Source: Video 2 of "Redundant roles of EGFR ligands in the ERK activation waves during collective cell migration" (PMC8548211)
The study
The authors knock out the EGFR ligand genes expressed in MDCK (dog kidney epithelial) cells, singly and together, and use a FRET biosensor to test which ligands matter for the spread of ERK activation between cells.

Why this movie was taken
To switch ERK on artificially in one population and watch its neighbours. Left panel: wild-type (WT) neighbours. Right panel: 4KO neighbours, lacking EGF, HBEGF, TGFα and EREG. In both, they border WT cells carrying rapamycin-activable mSos1, a Ras activator used to turn on ERK; these are probably on the right side of each panel (not stated). All cells express the nuclear ERK sensor EKARrEV-NLS. Colour shows FRET/CFP ratio, reporting ERK activity (brighter gold presumably higher). Rapamycin (250 nM) is added at 0, then marked "+Rapa". Clock in h:min, -00:55 to 05:05, about 5 min per frame. Scale bar 100 µm.

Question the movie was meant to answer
When ERK is switched on in the mSos1 cells, what happens to ERK activity in adjoining WT or 4KO cells?

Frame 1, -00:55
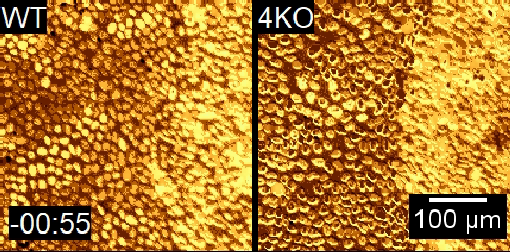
Each panel shows a confluent MDCK epithelium in which two cell populations meet. In MDCK cells, ERK is known to spread by relay: active ERK promotes ADAM17-dependent shedding of membrane-anchored EGFR ligands, which bind EGFR on neighbours and switch on Ras, Raf, MEK and ERK there. The experiment starts this chain artificially, as rapamycin should activate Ras through mSos1 only in the engineered cells. 4KO neighbours cannot make four of the ligands but can presumably still receive them from the WT-derived mSos1 cells, so the comparison separates answering a signal from passing it on.

Before the drug, WT neighbours are already uneven: clusters of high-ratio nuclei sit among quieter cells, consistent with spontaneous local ERK activity. 4KO neighbours are mostly low, with scattered high nuclei, so ERK activity is not absent without these ligands. Their bright nuclear rims are probably ratio edge effects rather than ERK localisation.

The presumed mSos1 population already has a high ratio, stepping sharply down at the 4KO border but blending more gradually into WT cells. This could mean leaky Ras activation, or a sensor or fluorescence offset between lines. It cannot be a rapamycin response, so each population's change from its own baseline will matter most.

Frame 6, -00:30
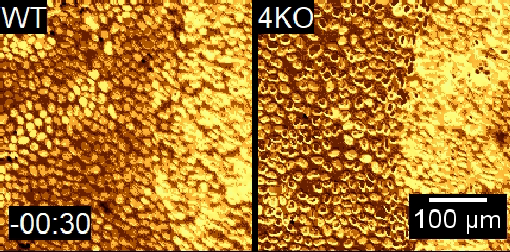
The WT neighbours are relaying ERK activity from cell to cell without any drug. A band of high-ratio nuclei well away from the presumed mSos1 population advances roughly 50 µm in 25 minutes, about 2 µm/min. Cells just ahead switch on as those behind fall back to low ratio, while the nuclei themselves barely move, so activity is travelling through nearly stationary cells. ERK waves in migrating MDCK sheets are reported at the same speed (PMC12377714). This fits ligand shedding from each active cell, with phosphatases and negative feedback probably switching ERK off behind the front. The wave runs roughly parallel to the border, so it probably starts among the WT cells rather than in the mSos1 cells.

The 4KO neighbours form no comparable band. A loose cluster of active nuclei shifts about 40 µm, mostly along the border rather than toward it, as some nuclei brighten and others dim, so some short-range spread by another route remains possible.

The presumed mSos1 cells beside the 4KO cells also brighten somewhat before rapamycin, so their baseline is not flat.

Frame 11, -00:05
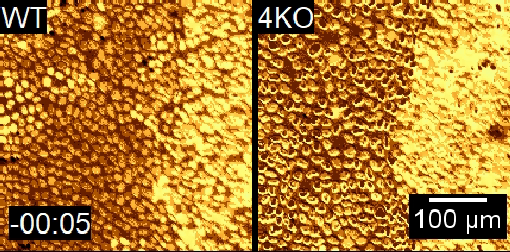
The WT relay keeps running without the drug but is losing strength. The ERK-active band advances another 40 µm or so over 25 minutes, about 1.6 µm/min, lighting up fresh nuclei ahead while those behind return to low ratio. Its part nearer the border now has fewer high-ratio nuclei, and the separate active patch ahead of it has faded. Ligand shedding there may no longer reach the threshold to trigger the next cells, or those cells may be refractory after recent activity. The direction is now clearly oblique and partly away from the border, so the argument for an origin away from the mSos1 cells should be softened.

A second wave is starting at the upper border. WT cells touching the mSos1 cells there switch on from about -00:25, and the active zone moves some 25 µm outward by -00:05, a little under 2 µm/min. The mSos1 cells may already be releasing enough ligand to trigger neighbours, or this may be another spontaneous wave. Either way, outward spread from the border has begun before rapamycin.

Among the 4KO cells, the active nuclei noted before dim and isolated others brighten without forming a front, which fits sporadic activation with little relay. The presumed mSos1 cells beside them rise further, still before the drug.

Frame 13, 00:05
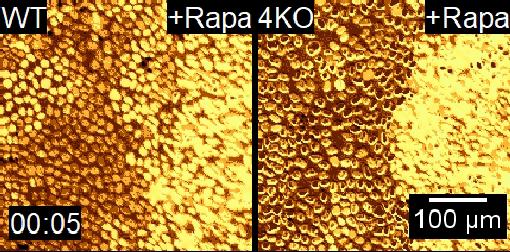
Rapamycin has probably recruited mSos1 and switched on Ras, and ERK rises within about 5 minutes of the nominal addition. The engineered cells gain ratio in both panels, more than in the preceding 5 minutes, although beside 4KO cells they were already near the top of the display range.

The WT response is laid over a wave already under way. At the upper border, the active zone that started before the drug simply continues outward, with no clear jump. In the middle region, nuclei switch on together out to roughly 100 µm from the border within these few minutes, while many cells farther below stay low. That is too far for a relay at about 2 µm/min, so the cells were probably primed by the patches already active there, or shed ligand reached several rows together. Adding medium could also contribute, since WT cells far from the border also brighten.

4KO cells form no such zone: the first rows stay mostly low, with no net rise between 20 and 100 µm from the border, and only scattered nuclei brighten. Any ligand from the mSos1 cells has not yet produced an obvious response there, though 5 minutes is early.

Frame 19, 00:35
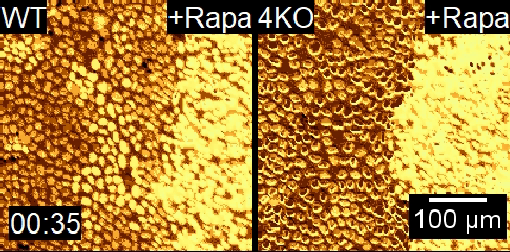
WT cells are now relaying ERK activation away from the mSos1 population as a travelling pulse. The leading edge advances about 30-55 µm in the upper and middle border region and 80-100 µm lower down, roughly 1-3 µm/min. It switches on cells that were low just after rapamycin and reaches some 130-150 µm from the border. This pace fits repeated ligand shedding and EGFR activation, each active cell triggering the next.

Only the middle and lower parts of this pulse began at the addition of rapamycin. Its upper part is the same front that had left the border before the drug, so rapamycin cannot be credited with starting it, although it may help sustain it. Behind the front, upper WT cells near the border fall back although the mSos1 cells stay high, probably through negative feedback or EGFR desensitisation. The older active patch far from the border also largely fades, so the new wave is not simply its continuation.

The 4KO cells, facing equally high mSos1 neighbours, form no front, and several scattered active nuclei dim. Loss of relay could explain the missing long-range spread, but the low first rows suggest that even direct activation by incoming ligand is weak or below what this display shows.

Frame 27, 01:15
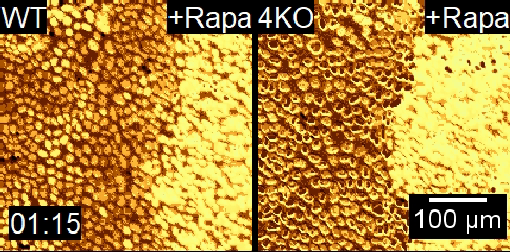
The WT relay carries the ERK pulse to roughly 200 µm from the mSos1 border, then loses strength. In the lower part, the leading edge advances about 60 µm by 00:55, near 3 µm/min. It then largely stalls, and its high-ratio nuclei become fewer and dimmer by 01:15. Each cell's shed ligand may no longer push the next cell past threshold, or the wave may be meeting cells still refractory after the spontaneous activity seen there earlier.

Behind the pulse, WT cells fall to intermediate ratios with scattered brighter nuclei, and no second front has left the border although mSos1 cells stay high. Sustained stimulation is therefore answered transiently, probably through feedback or EGFR desensitisation.

The 4KO cells still form no front. A small group near the top and a few border cells brighten, some only briefly. This slightly softens the earlier picture of silent first rows: incoming ligand may activate some 4KO cells directly, though sporadic activity could explain it too.

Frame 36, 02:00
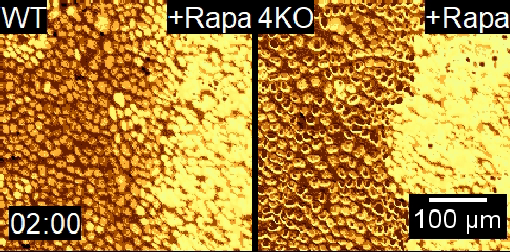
The WT cells at the mSos1 border have become excitable again and start a second ERK pulse from two places. The first pulse fades to intermediate or low ratio by 01:45. Meanwhile, cells beside the lower-middle border switch on around 01:25, and activity then passes obliquely outward and along the border into the middle region. It travels roughly 100 µm in 35 minutes, near 3 µm/min, while the cells where it began dim. At the bottom of the sheet, another group switches on from about 01:20, spreads some 70 µm outward, and dies out by 02:00. More WT cells beside the upper border brighten by 02:00.

So the transient response noted earlier was a refractory phase, not lasting desensitisation: as feedback relaxes, continued ligand release from the still-active mSos1 cells can probably re-trigger neighbours, about 75 minutes after the first response. The patchy start suggests recovery differs between cells, though a spontaneous wave remains possible.

The 4KO cells still generate no front. A small cluster roughly 100 µm from the border brightens late, but the rows between stay mostly low, so this looks sporadic rather than relayed.

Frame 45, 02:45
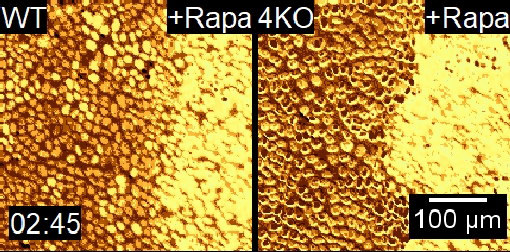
The second WT pulse grows into a true relay wave in the upper and middle sheet. From the group active at 02:00 in the middle region, the ERK-active front moves about 80 µm farther by 02:45, to roughly 170 µm from the mSos1 border, nearly as far as the first pulse. It covers about 40 µm in the first 15 minutes, then slows to 1-2 µm/min. It also broadens toward the top, then breaks into scattered nuclei as cells behind it return to intermediate ratio. This fits successive rounds of ligand shedding through cells that have recovered from the first pulse, with weaker transmission at the end.

A third round starts beside the lower border while the second is still travelling. A few nuclei there switch on by about 02:10 and recruit a clear group by 02:30, less than an hour after the bottom of the sheet began its previous round. Different stretches of border therefore fire on their own schedules. Far from the border, a separate active patch advances about 50 µm toward the middle of the WT sheet. It is probably spontaneous, and cells it has recently activated may be refractory to the approaching wave.

The 4KO cluster fades as a few cells 30-60 µm from it brighten in turn, a weak local spread that never becomes a front. Their mSos1 neighbours remain high, so a sustained source is not enough to start a long-range relay there.

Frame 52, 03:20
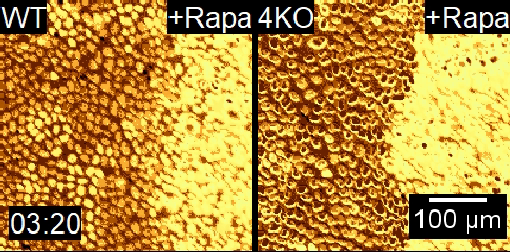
The third WT round, begun beside the lower border about half an hour earlier, now runs out into the sheet as a relay. Cells around the active group are recruited within 5-10 minutes, and by 03:20 activity has moved about 70 µm outward, near 2 µm/min, to roughly 170 µm from the border, while cells behind it dim. It also spreads upward into the lower-middle sheet. Since the mSos1 cells are steadily active and this round followed the last by about an hour, recovery from negative feedback, rather than ligand supply, probably sets the pace. Models of EGFR-driven MAPK signalling give feedback cycles of an hour or longer (PMC5206726). A spontaneous origin remains possible.

The second wave fades in the upper-middle sheet as the far patch reaches it. The patch's activity then shifts inward and downward through fresh cells, as expected if waves cannot re-enter refractory tissue. Near the middle border, another few cells switch on late.

The 4KO cells show only isolated nuclei brightening or dimming, with no recurring front despite the same sustained source.

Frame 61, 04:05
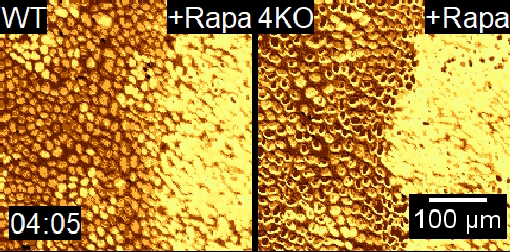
WT ERK waves extinguish one another where they meet, and recovered cells elsewhere start new ones. The far patch and the third wave converge in the lower-middle sheet and thin out together from 03:35, leaving few high-ratio nuclei by 03:50. That is expected when each front meets refractory cells, although fading ligand release could contribute. Below the meeting place, activity that met no opposing front runs on to the far edge of the field.

New activity soon appears in the lower sheet. A group about 115 µm from the border switches on from about 03:50 and widens by 04:05, within an hour of the third wave crossing it. Because the cells between it and the border stay quieter, it looks self-started rather than directly triggered by the mSos1 cells.

Along the upper-middle border, WT cells switch on from about 03:40 and form a cluster reaching roughly 80 µm from the mSos1 cells by 04:05, about 90-100 minutes after that region's last activity. A separate patch moves outward through the upper far sheet, probably a spontaneous relay.

Two groups of 4KO cells become active, one near the top and one roughly 80-170 µm from the lower border. Each builds over 15-20 minutes, peaks around 03:50, and is shrinking by 04:05. The lower one stays in place and the upper one shifts about 50 µm, so some local spread through remaining ligands is possible, but neither sends out a long-range front.

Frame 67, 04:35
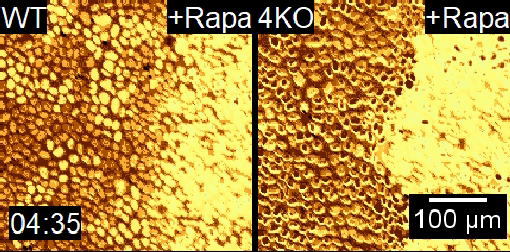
The WT round that began along the upper-middle border becomes another full ERK relay. Its front advances about 65 µm farther from the mSos1 cells, near 2 µm/min, and spreads along the border both upward and downward, while cells nearest the border fall to intermediate ratio. As before, newly triggered cells probably shed ligand onto recovered neighbours while feedback quiets those behind.

The upper far patch spreads mainly downward, about 55 µm at a little under 2 µm/min, and widens. It dims where it started, and only a few tens of micrometres of quieter cells separate it from the border-derived wave.

In the lower sheet, the group that appeared about 115 µm from the border opens out like a target wave. One arm moves outward and up, while another, joined by cells at the bottom of the sheet, moves toward the mSos1 border at about 2 µm/min. A wave approaching the source shows that WT cells relay in whichever direction their neighbours are ready to fire, not only away from the mSos1 cells.

The lower 4KO group fades by about 04:20 without recruiting a front, so it was transient. A few cells touching the middle of the mSos1 border brighten late, possibly by direct ligand reception, but edge effects or intermixed mSos1 cells could explain this.

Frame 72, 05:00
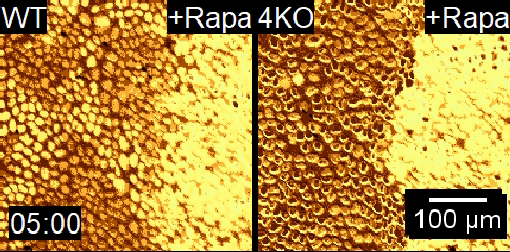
The WT waves fuse and then travel together through recovered cells. As the upper far patch sweeps down about 70 µm (2-3 µm/min), the border-derived wave spreads outward and down to meet it around 04:45-04:50. The outward arm of the lower target wave also extends up to join, so by 05:00 a continuous ERK-active band crosses the mid-sheet. Behind it, upper cells fall to intermediate ratio. Each front probably ends where it meets refractory cells, but ligand shed along the joined edge can still trigger quieter cells below. So whether meeting waves vanish or merge probably depends on whether any recovered cells lie beyond the meeting line.

The other arm of the lower target wave reaches the WT cells beside the lower mSos1 border and dims there by 05:00. It cannot add visibly to cells that are already held at high ratio, and the cells behind it have just fired.

Among the 4KO cells, the middle border cells largely dim again, and only a couple of nuclei brighten far from the border, without recruiting neighbours. After five hours beside a high-ratio source, they still form no long-range front, consistent with these ligands being needed for relay; direct reception remains unresolved.

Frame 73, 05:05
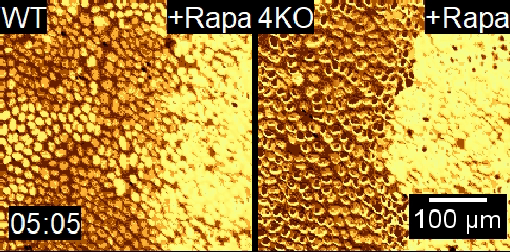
The WT relay is still running when the movie ends. In these last five minutes the fused ERK-active band holds its place across the mid-sheet. A few more nuclei along it reach high ratio, while cells behind it, in the upper sheet, dim a little further. That fits continuing ligand-driven recruitment with feedback shutting off the rear, but the interval is too short to measure an advance.

Among the 4KO cells, the pair of bright nuclei far from the border stays above its surroundings, though below its peak, without activating neighbours. The mSos1 cells beside them stay near the top of the display, where modest changes would be hidden.

Overall, WT cells beside a sustained source show repeated travelling pulses and 4KO cells form no long-range front, which supports a need for these ligands in relay. This movie does not test whether 4KO cells respond to added ligand, but in a companion movie of the study they brighten within minutes of each of the four ligands, so their receptor pathway works. Spontaneous WT waves, and the front that left the border before rapamycin, mean not every wave can be credited to mSos1.

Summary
MDCK cells relay ERK activity: in known biology, active ERK promotes shedding of EGFR ligands, which activate ERK next door. WT neighbours already carried spontaneous waves before the drug, at about 2 µm/min through nearly stationary cells, so activity travelled rather than cells. One front left the upper border about 20 minutes before rapamycin. Rapamycin, presumably acting through mSos1 and Ras, raised the already high ratio in the engineered cells by 00:05. WT cells beside the middle and then lower border switched on, joined the earlier upper front, and carried a pulse out at 1-3 µm/min to roughly 200 µm by 01:15. Although the source stayed high, WT cells behind the pulse quieted, probably through negative feedback, and later recovered. New rounds began near the border around 01:20, 02:10 and 03:40. Another began inside the sheet around 03:50 and spread both outward and toward the mSos1 cells. Waves thinned where they met around 03:35-03:50, but fused around 04:45-04:50 into a band still active at 05:05. The 4KO cells, beside an equally high source, showed only scattered or small-group activity, at most spreading locally, and no long-range front.

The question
WT neighbours show repeated ERK pulses that travel away from the mSos1 cells; 4KO neighbours form no long-range front in five hours. The movie answers this clearly for long-range spread: compare 00:05 with 00:35-01:15, then 02:00-02:45 and 04:05-05:05. From 00:05 to 00:35, WT ratio rises out to 100-150 µm from the border, while 4KO shows no net rise between 20 and 100 µm. It answers only partly for cause. WT waves before rapamycin (-00:55 to -00:05), including one leaving the border, mean that not every wave can be credited to mSos1, and the source was high before the drug. Direct reception by the first 4KO rows is unresolved, since only brief, ambiguous brightening appears there. One field per genotype supports but does not prove that these ligands are required. A companion movie, in which 4KO cells brighten within minutes of each added ligand, argues against a dead receptor pathway.

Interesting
1. WT cells turn a steady source into pulses, about 70-100 minutes apart at most single sites near the lower border and 90-140 minutes higher up. Recovery from feedback may set the rhythm; models of the pathway give feedback cycles of an hour or longer (PMC5206726). Moderately sure of the pulsing, less of the interval. Test: track single cells, vary rapamycin dose, and give paired ligand pulses to measure the refractory time.

2. WT waves thin out at one meeting and join into a continuous band at another, and one group sends waves both away from and toward the source. This is expected of an excitable sheet whose outcome depends on refractory cells. Moderately sure; coincidence is possible. Test: start two waves optogenetically at set angles and delays.

3. The first 4KO rows stay mostly low although their mSos1 neighbours should make all four ligands and 4KO cells can answer added ligand. Ligand may act over too short a range or at too low a dose without relay; sensor offsets between lines could also mask weak responses. Low confidence. Test: add graded EGF to both genotypes, measure pERK in the first rows, and place 4KO mSos1 cells beside WT cells.

